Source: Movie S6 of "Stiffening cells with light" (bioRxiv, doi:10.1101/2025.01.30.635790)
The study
The authors ask whether exciting fluorescent probes affects living cells, using human CD4+ T cells and other cell types. They measure cell mechanics and, separately, follow reactive oxygen species (ROS) inside cells.

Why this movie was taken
It is an imaging-only test, with no mechanical measurement. Four T cells, one per panel in a 2 x 2 layout, are each gently held by a micropipette and loaded with two dyes. CellTracker Red is the dye deliberately excited with strong light (200 ms green, 100% lamp power). DCFH-DA is the ROS reporter: it becomes fluorescent when oxidised inside the cell, but is not specific to one ROS and not linear with ROS level. It is read with a short, weak exposure (50 ms blue, 10% power) after each green exposure. The pair is repeated twice per second; only the DCFH-DA images are shown, in grey. Clock in minutes:seconds, 00:00 to 02:29. Scale bar 5 µm. Room temperature. The lower left panel is blank in the last frame; the reason is not stated.

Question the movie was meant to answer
How does the DCFH-DA signal in each T cell behave over time during repeated light exposure?

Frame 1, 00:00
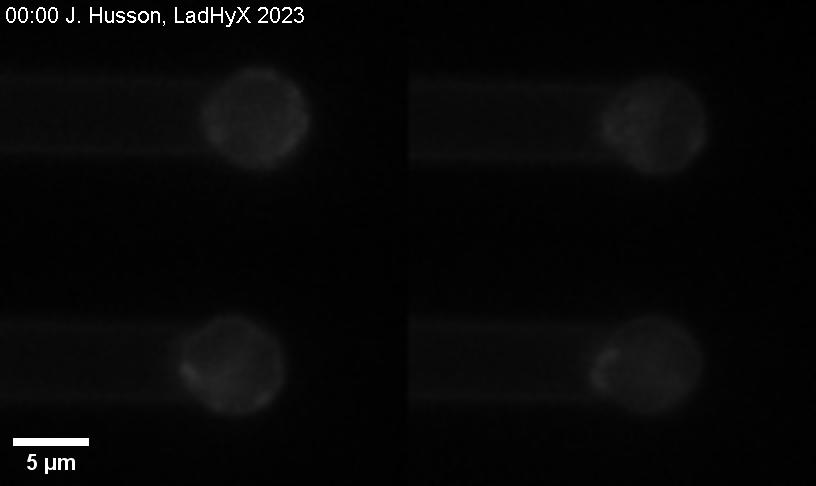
Each panel holds one resting-sized human CD4+ T cell, about 7 µm across and round, at the mouth of a micropipette. In such cells a large nucleus normally fills most of the volume, leaving a thin shell of cytoplasm with mitochondria and other organelles. Esterases in the cell cut DCFH-DA to DCFH, which fluoresces only once oxidised to DCF, usually by radicals or by peroxide acting with peroxidases, haem or iron. Glutathione, peroxiredoxins and catalase normally keep such oxidants low. CellTracker Red, largely bound to cell thiols, is the suspected source: an excited dye can pass energy or electrons to oxygen and make ROS. The experiment asks whether repeated excitation outruns these defences.

At the start, all four cells are intact and weakly fluorescent, so little DCFH has been oxidised. This baseline probably combines normal metabolism, oxidation during loading and perhaps the first green exposure. The signal is slightly stronger at the cell edge and in patches, clearest on the pipette side of the two lower cells. These patches are probably cytoplasm or organelles beside the nucleus, but a single frame cannot separate more dye from more oxidation. DCF can itself sensitise ROS formation under blue light, though the readout is kept weak.

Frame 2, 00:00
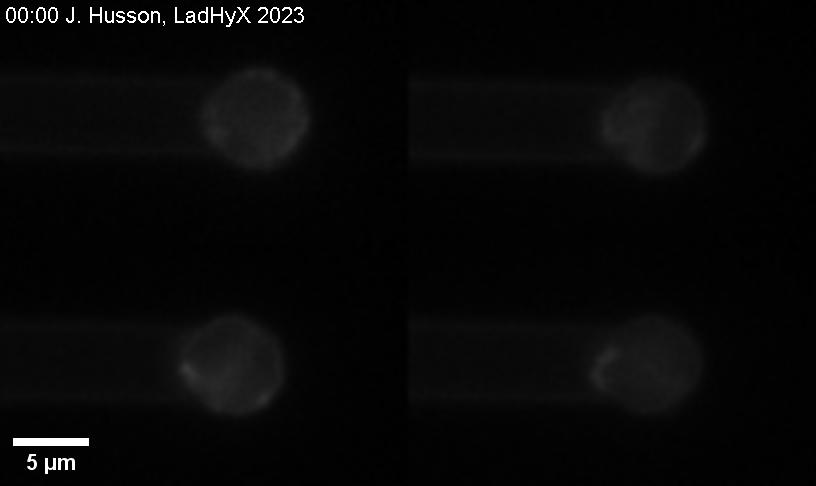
The four T cells have already begun to oxidise DCFH: between the first two readings, half a second and one exposure pair apart, DCF signal above background rises by roughly 10-20% in every cell, most in the lower left. The pipette background does not rise with it, so the gain belongs to the cells. One strong green dose therefore probably makes enough oxidant to convert measurable probe, and thiols and antioxidant enzymes do not intercept all of it. No lag while defences are used up is seen, although two readings alone say little about the course to come.

The bright patches stay in the same places, including the pipette-side crescent in the lower right cell and the two edge spots in the lower left cell, and they brighten along with the rest of each cell. That supports real cell structures, perhaps organelle-rich cytoplasm beside the nucleus, holding or oxidising probe rather than a chance variation in sharpness. Every cell keeps its round outline.

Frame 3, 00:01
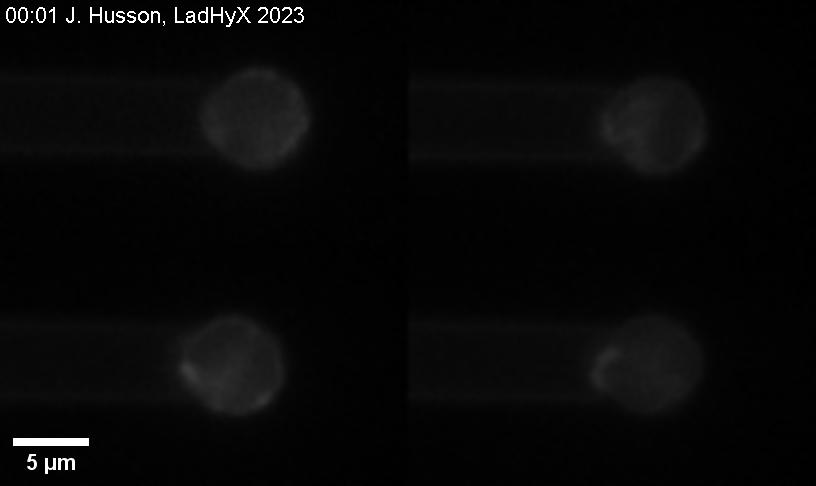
The four T cells go on oxidising DCFH at once: after about one second and two further doses, DCF signal above background stands about 40% over the first reading in the lower left cell, about 30% in the upper right, and 20-25% in the other two. A rise that starts with the first dose and continues at a steady rate means that antioxidant buffering lets part of the oxidant through from the beginning, and that probe oxidation is not held up by a slow preparatory step.

In the lower left cell both edge spots gain in step with the body, and the pipette-side patch looks broader mainly because it is brighter against the pipette; small organelle movements could add to this. The lower right crescent also brightens in place, so signal differences within cells still follow the pattern present at the start. All four cells stay round and held at their pipettes.

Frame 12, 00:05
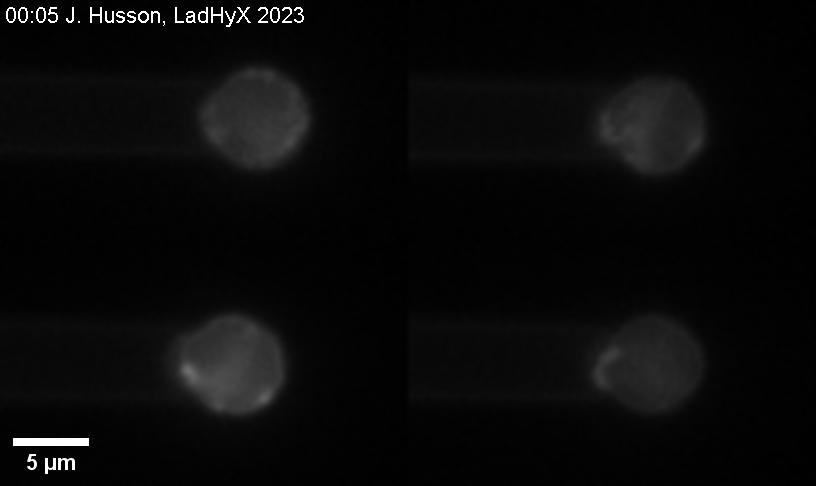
The T cells keep oxidising DCFH at an almost constant rate: over about four seconds and nine further light doses, DCF signal above background roughly doubles in every cell, by about 120% in the lower left, 100% in the upper right and 80% in the upper left and lower right. The lower left cell gains most in absolute terms, and the lower right cell, though dimmest, shares fully in the rise. Each dose therefore adds a little DCF.

Whole interiors brighten along with the edge patches. DCF is small enough to spread through cytoplasm and nucleus within seconds, so diffuse signal does not locate the ROS source. Differences between cells could reflect dye loading, esterase activity or antioxidant capacity. Excited CellTracker Red is the probable driver: in the study's companion recording of T cells with the same two dyes, two readings about eight seconds apart before any green light are equal, and the signal jumps by more than half after the first green exposure. All four cells keep their outlines, with no visible sign of damage.

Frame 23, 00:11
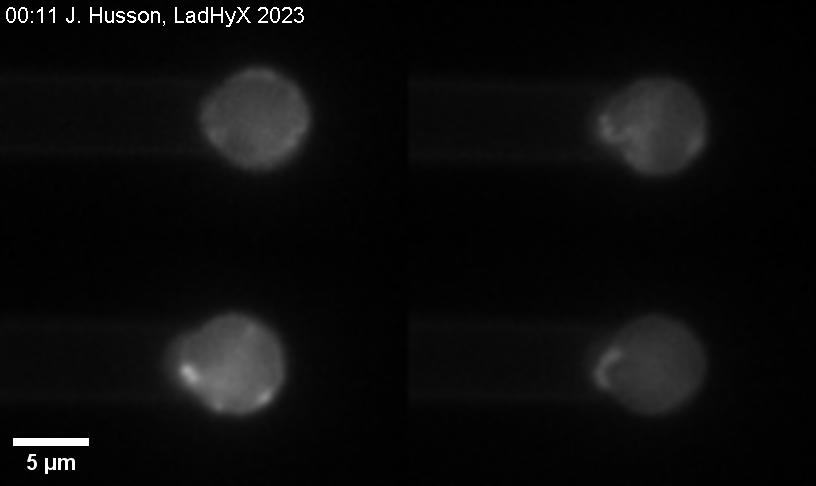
The four T cells keep accumulating oxidised DCF through 11 more light doses, each gaining about half again of its earlier signal (48-60%). The lower left cell still forms DCF fastest in absolute terms and the lower right slowest, but their proportional gains are similar, so much of the difference between cells could be dye load rather than antioxidant strength. The rate eases slightly in three cells and holds in the lower right, with no burst, as expected if each exposure oxidises a further share of the remaining DCFH.

In the lower left cell, the interior and both edge patches brighten together. The pipette-side patch now stands out strongly and may be organelle-rich cytoplasm holding more probe or oxidising it faster; this signal cannot separate the two.

A faint bulge becomes easier to see on that cell's pipette side, within its earlier extent. It is probably a short cap of cytoplasm drawn into the pipette mouth, as companion transmitted-light recordings show in held T cells before any excitation, rather than a new bleb.

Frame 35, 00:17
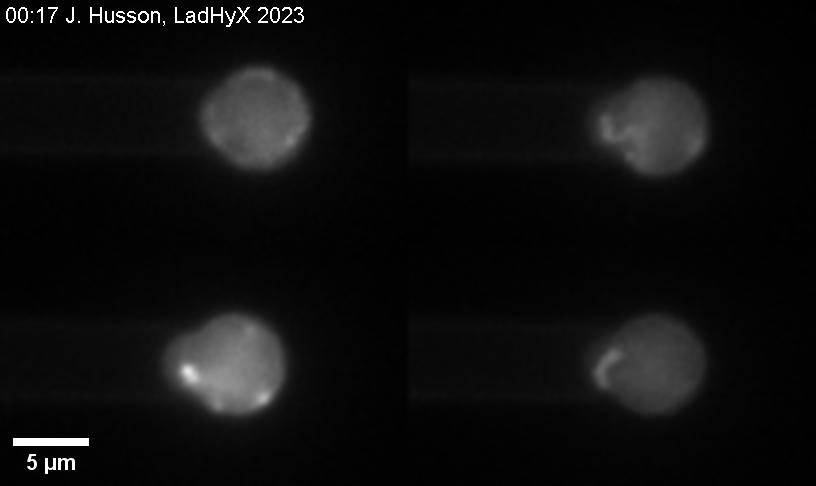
The T cells go on forming DCF through 12 more doses, and all four gain about a third of their signal (31-35%), including the lower right cell. In absolute terms formation slows by about 10-20% over these six seconds. That mild easing could mean less ROS per dose as CellTracker Red bleaches, or DCFH running down, but DCF bleaching or leaking out could also offset new oxidation.

In the lower left cell, the pipette-side bulge is easier to see while its extent hardly changes. That favours cytoplasm already there, filling with DCF, over a bleb actively inflating. The patch at its base brightens slightly more than the body, so probe is probably being oxidised or held in an organelle cluster there.

In the upper right cell, the bent strand on the pipette side, already recognisable in earlier frames, stands out clearly without changing place, probably organelles gathered in cytoplasm beside the nucleus. The lower right crescent also keeps its shape. No cell abruptly loses dye, so there is no sign of membrane rupture.

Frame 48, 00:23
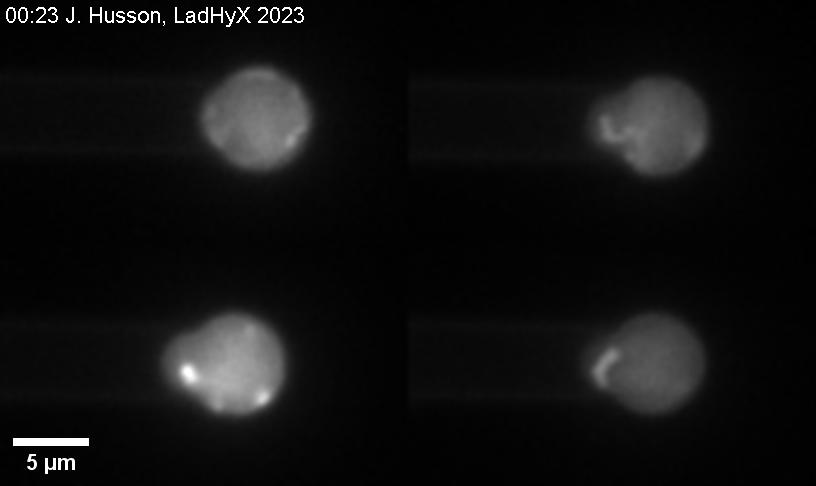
The upper left T cell begins to oxidise DCFH faster: from about 00:18 its DCF gain per dose climbs by roughly a fifth after slowing until then, while formation in the other three cells still eases slightly. Over 13 doses every cell gains a quarter or so of its signal (23-29%), the lower right included. The same light each time cannot explain a speeding up, so something inside the upper left cell has probably changed: a thiol or enzyme defence running low, more catalyst such as haem or iron reaching the probe, or DCF moving to a place where it fluoresces more strongly. The frames cannot choose among these.

In the lower left cell, the pipette-side bulge brightens with the cell body and keeps its size, further weakening the idea of a growing bleb; its bright patch now reaches display saturation. The upper right cell has a similar lobe containing its bent strand. In polarised T cells, mitochondria, Golgi and centrosome often gather in such a region, but no organelle marker is shown. All bright structures hold their positions.

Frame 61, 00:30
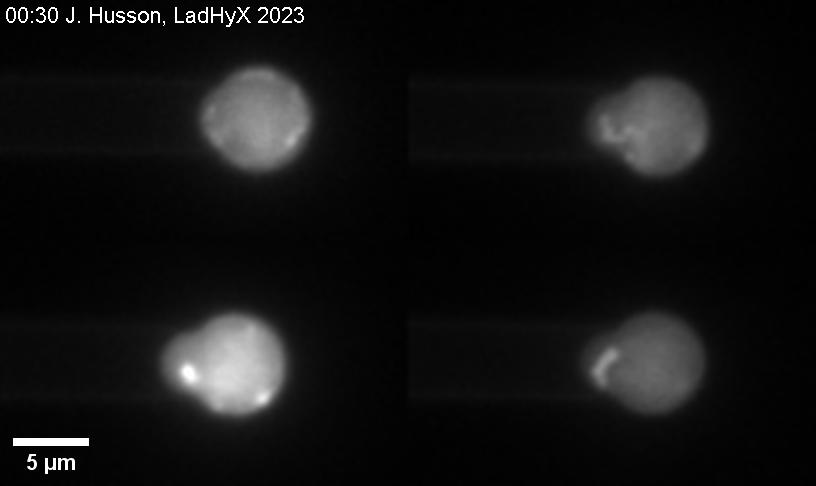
The lower left T cell suddenly forms DCF faster: from about 00:26 its rate climbs, and by 00:30 it has roughly doubled, after slowing gently until then. The signal summed over the whole cell accelerates too, so movement of equally bright DCF from one compartment to another is not enough. A defence such as glutathione may have run low, or oxidation may have been catalysed by material escaping damaged organelles; cytochrome c released from mitochondria, for instance, oxidises this probe (PMC9329753). Release of DCF from acidic lysosomes could also contribute, because its fluorescence is strongly suppressed at acidic pH (PMC9329753). No marker here separates these.

Its body and lobe brighten by the same proportion, while the edge spot opposite the pipette loses contrast as the body catches up; the pipette-side patch is too saturated to judge.

The other three cells each gain a little under a fifth, the upper left slowing again after its own faster spell. The upper right strand is partly overtaken by its surroundings. All four cells keep their outlines and dye.

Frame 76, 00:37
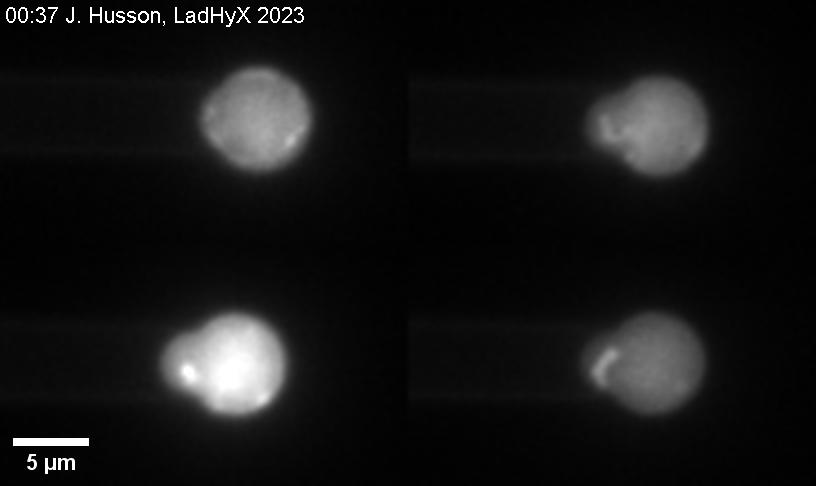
The upper right T cell now accelerates in its turn: from about 00:32 its DCF gain per dose rises until, at about 00:36, it is nearly double what it was at 00:30, and the cell gains about a quarter in all. Meanwhile the lower left cell's burst subsides: DCF still climbs by about a fifth, but its rate drops to a quarter or less of the 00:30 value. The body centre is close to display saturation, yet the unsaturated lobe slows as well, so the approach to a plateau is real. The same sequence at different moments in separate cells suggests an internal threshold, reached after a different dose in each, though probe running out could end it.

The upper left cell slows further and the lower right climbs steadily by about a sixth, without a burst.

In the lower left cell, the edge spot opposite the pipette sinks into the brightening body. The upper right strand also stands out less, mainly because the body gains on it rather than because it dims. All four outlines remain stable, with no blebbing or abrupt dye loss.

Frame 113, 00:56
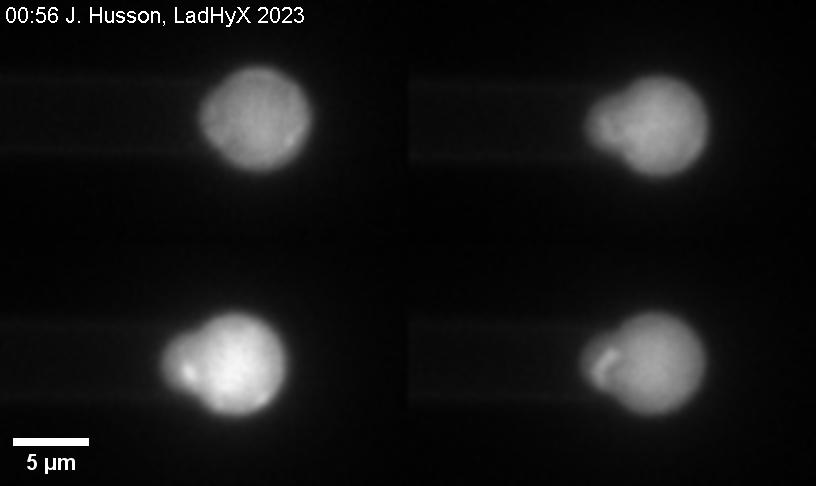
The lower right T cell has its own burst of DCF formation: from about 00:39 its rate doubles, peaking near 00:44, and its signal rises by about 45% over this interval of 37 doses. It is the last of the four to accelerate, after the upper left at about 00:18, the lower left at 00:26 and the upper right at 00:32. A shared process, such as defences running low or organelles releasing catalyst or dye, is therefore more likely than a peculiarity of this cell; each cell may reach it at its own dose.

The others turn over in the same order of level, not of start: the lower left peaks at about 00:42, the upper left at 00:43-00:44 and the upper right, after gaining another fifth, at about 00:52. Each then begins to dim as DCF loss outpaces formation, probably because DCFH or CellTracker Red is running down.

In the lower right cell the body catches up with the crescent, from two-thirds to nearly the same brightness, and the crescent's local excess shrinks. In the lower left, the patch itself dims. Organelles may be releasing dye, but local bleaching remains possible. Outlines stay intact.

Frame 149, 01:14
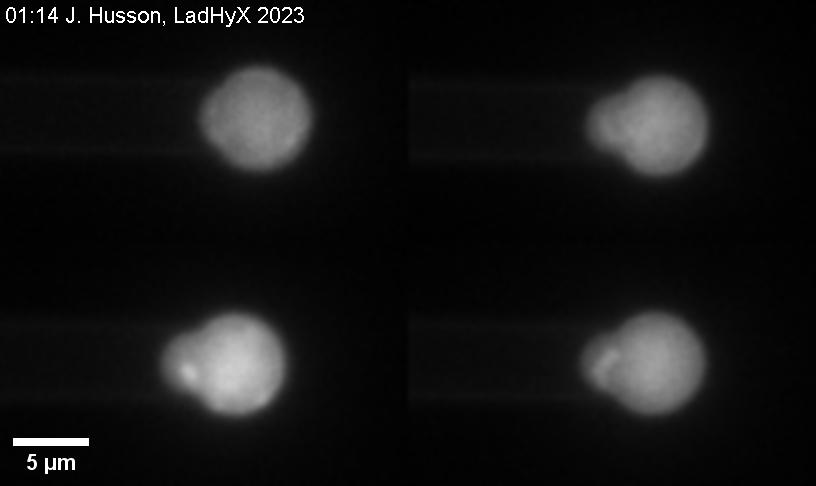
All four T cells pass from net DCF formation to net loss over 36 doses. The lower right cell is the last to turn, peaking at about 01:00 and then slipping by some 6%, while the lower left loses about 18% and the upper two 12-13%. This need not mean that ROS production has stopped or that the cells are recovering: cells do not readily reduce DCF back to DCFH, so the decline more probably reflects bleaching or export outpacing a shrinking supply of new DCF. The strong green exposures might bleach DCF too, through its weak absorption there.

The end of the lower right cell's burst does not show that its defences have recovered, since probe running out would end the rise as well. Its crescent loses local contrast faster than the body dims, so dye is being lost there by bleaching, escape into the cytosol or organelle movement.

All four cells keep their outlines and the lobes do not swell; gradual dimming favours slow loss over membrane rupture.

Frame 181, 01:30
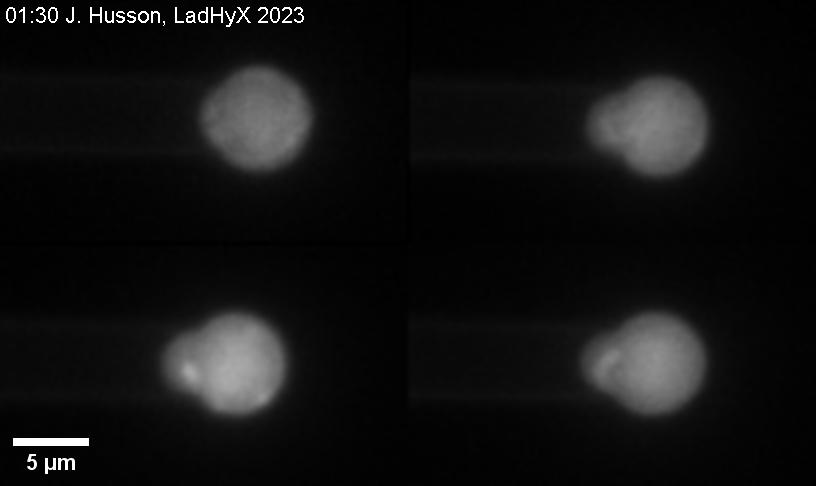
All four T cells now lose DCF steadily over 32 more doses: about 18% in the lower left, 15% in each of the upper two and 12% in the lower right. The lower right cell has thus followed the others through rise, burst and fall, only later. Bleaching or export exceeds new DCF formation in every cell; ROS may still be forming unseen as DCFH or CellTracker Red runs down.

In the lower left cell, the spot opposite the pipette and the pipette-side patch regain a little contrast as the body fades somewhat faster around them. Organelles there may be holding DCF while the cytosolic pool is lost, so net escape from them no longer seems dominant, though a small focus shift could also sharpen the spots. Cell outlines and lobes remain stable, with no visible sign of membrane failure.

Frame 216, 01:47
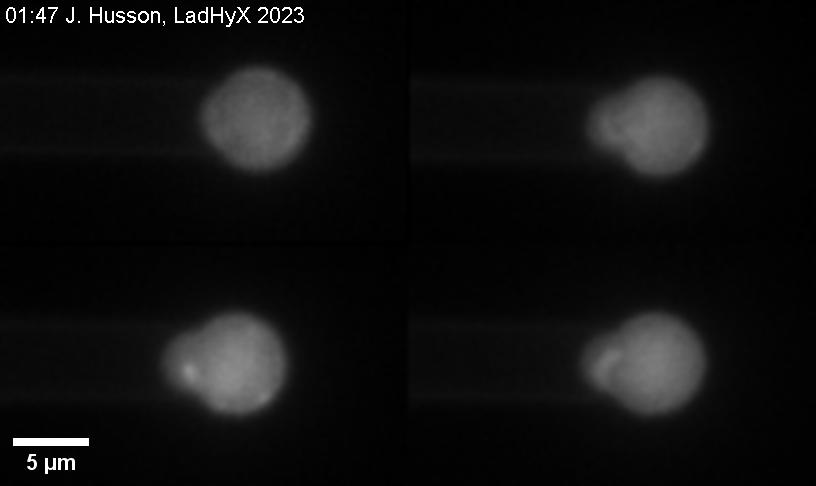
The four T cells keep losing DCF through 35 more doses, with no fresh rise in any of them. The loss is smooth and close to first order, about 1.3% per second in the lower left cell, 1.1% in the upper two and 0.9% in the lower right, so the cells are drawing closer in signal. Either bleaching or export could give this. Cultured liver cells, which pump the dye out actively, took about 20 minutes to lose half their DCF (PMC8147027), whereas these cells are losing half in about a minute; T cells at room temperature are unlikely to export it so much faster, so bleaching probably dominates. Convergence in DCF does not mean that the cells now share the same ROS level.

In the lower left cell, the pipette-side patch dims along with the body but slightly less, so organelles there may still retain some DCF. The lower right crescent keeps its place and regains a trace of contrast. Outlines and lobes stay unchanged, without blebbing or sudden dye loss.

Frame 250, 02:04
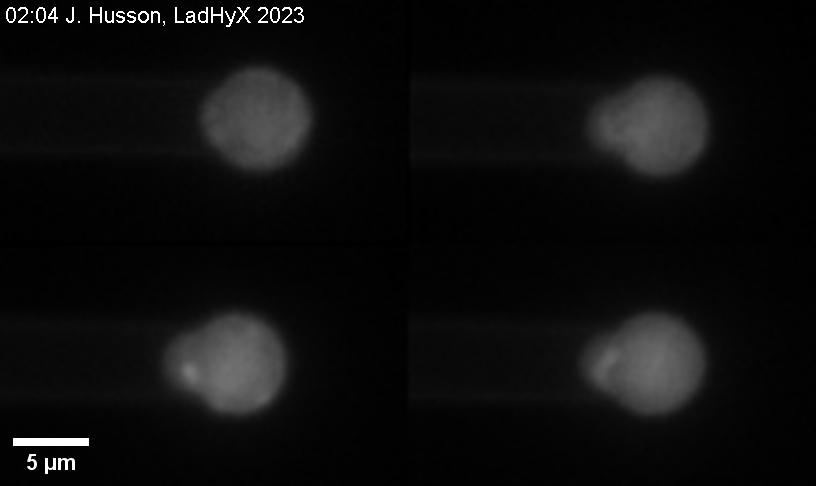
The four T cells keep losing DCF through 34 more doses, smoothly and without a second rise: about 20% in the lower left, 18% in each of the upper two and 15% in the lower right. Each cell fades at nearly the same fractional rate as before, so first-order loss still fits, with a somewhat slower constant in the lower right cell. That cell, which peaked last, may still be oxidising some DCFH and replacing part of what is lost, or its dye may bleach or leave more slowly. Its signal is now close to that of the lower left cell.

In the lower left cell, the pipette-side patch, lobe and body dim together, as expected if bleaching or export acts on the whole cell. The lower right strand persists. Outlines and lobes stay stable, so there is still no visible membrane failure, although ROS damage that leaves shape and dye retention intact would not show here.

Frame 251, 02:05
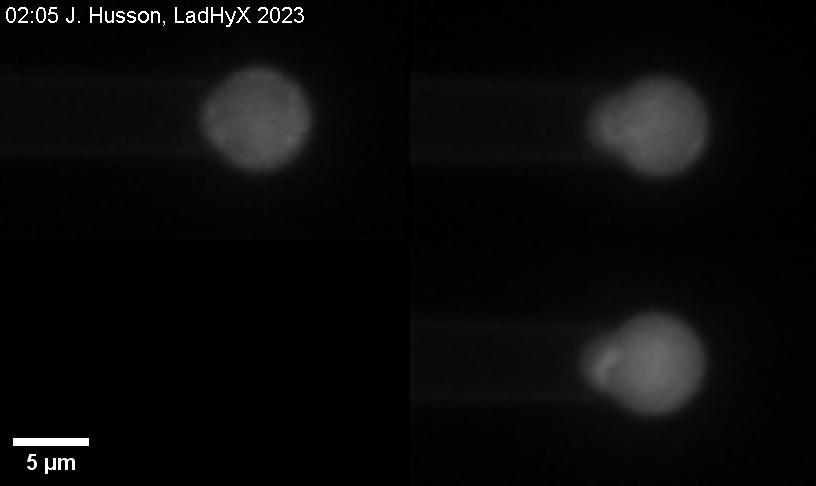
The three T cells still in view show almost no change in DCF over half a second and one more dose, as expected when formation, bleaching and export change the signal only slowly. The lower right cell's strand keeps its place and contrast.

The lower left cell's disappearance is not evidence of lysis or detachment: its pipette and background glow vanish in the same step, leaving the panel uniformly black. Its recording probably ended here. A bursting cell would lose dye but leave the pipette and background visible. Its last observed state, at 02:04, was an intact outline with DCF falling slowly, at about two-fifths of its peak and still some five times its starting level. Whether that cell later levelled off, kept dimming or was damaged cannot be known from this movie, so later comparisons rest on three cells.

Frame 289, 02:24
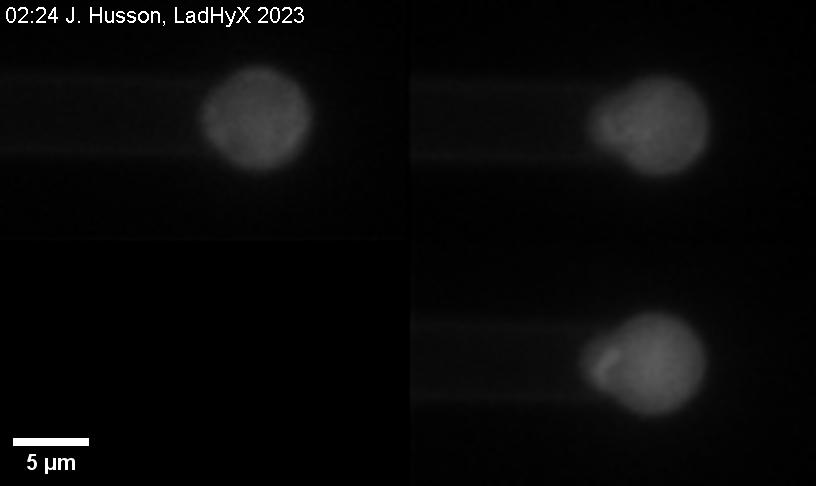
The three T cells still in view lose DCF steadily over about 19 seconds and 38 more doses, with no pause or second rise: about 20% in each of the upper two and 18% in the lower right, which remains the brightest. The lower right cell's fractional loss has crept up towards that of the others, so its supply of new DCF has probably dwindled, leaving bleaching or export to dominate.

If so, the falling signal says little about current ROS: with little DCFH left to oxidise, excited CellTracker Red could still be generating oxidants unseen.

In the lower right cell, the strand keeps its position and dims along with the body and lobe, so the loss acts across the cell, with no sign of dye moving from one compartment to another. All three outlines and the pipette-side lobes hold steady, again without blebbing or abrupt dye loss, though subtler oxidative or mechanical changes would not show here.

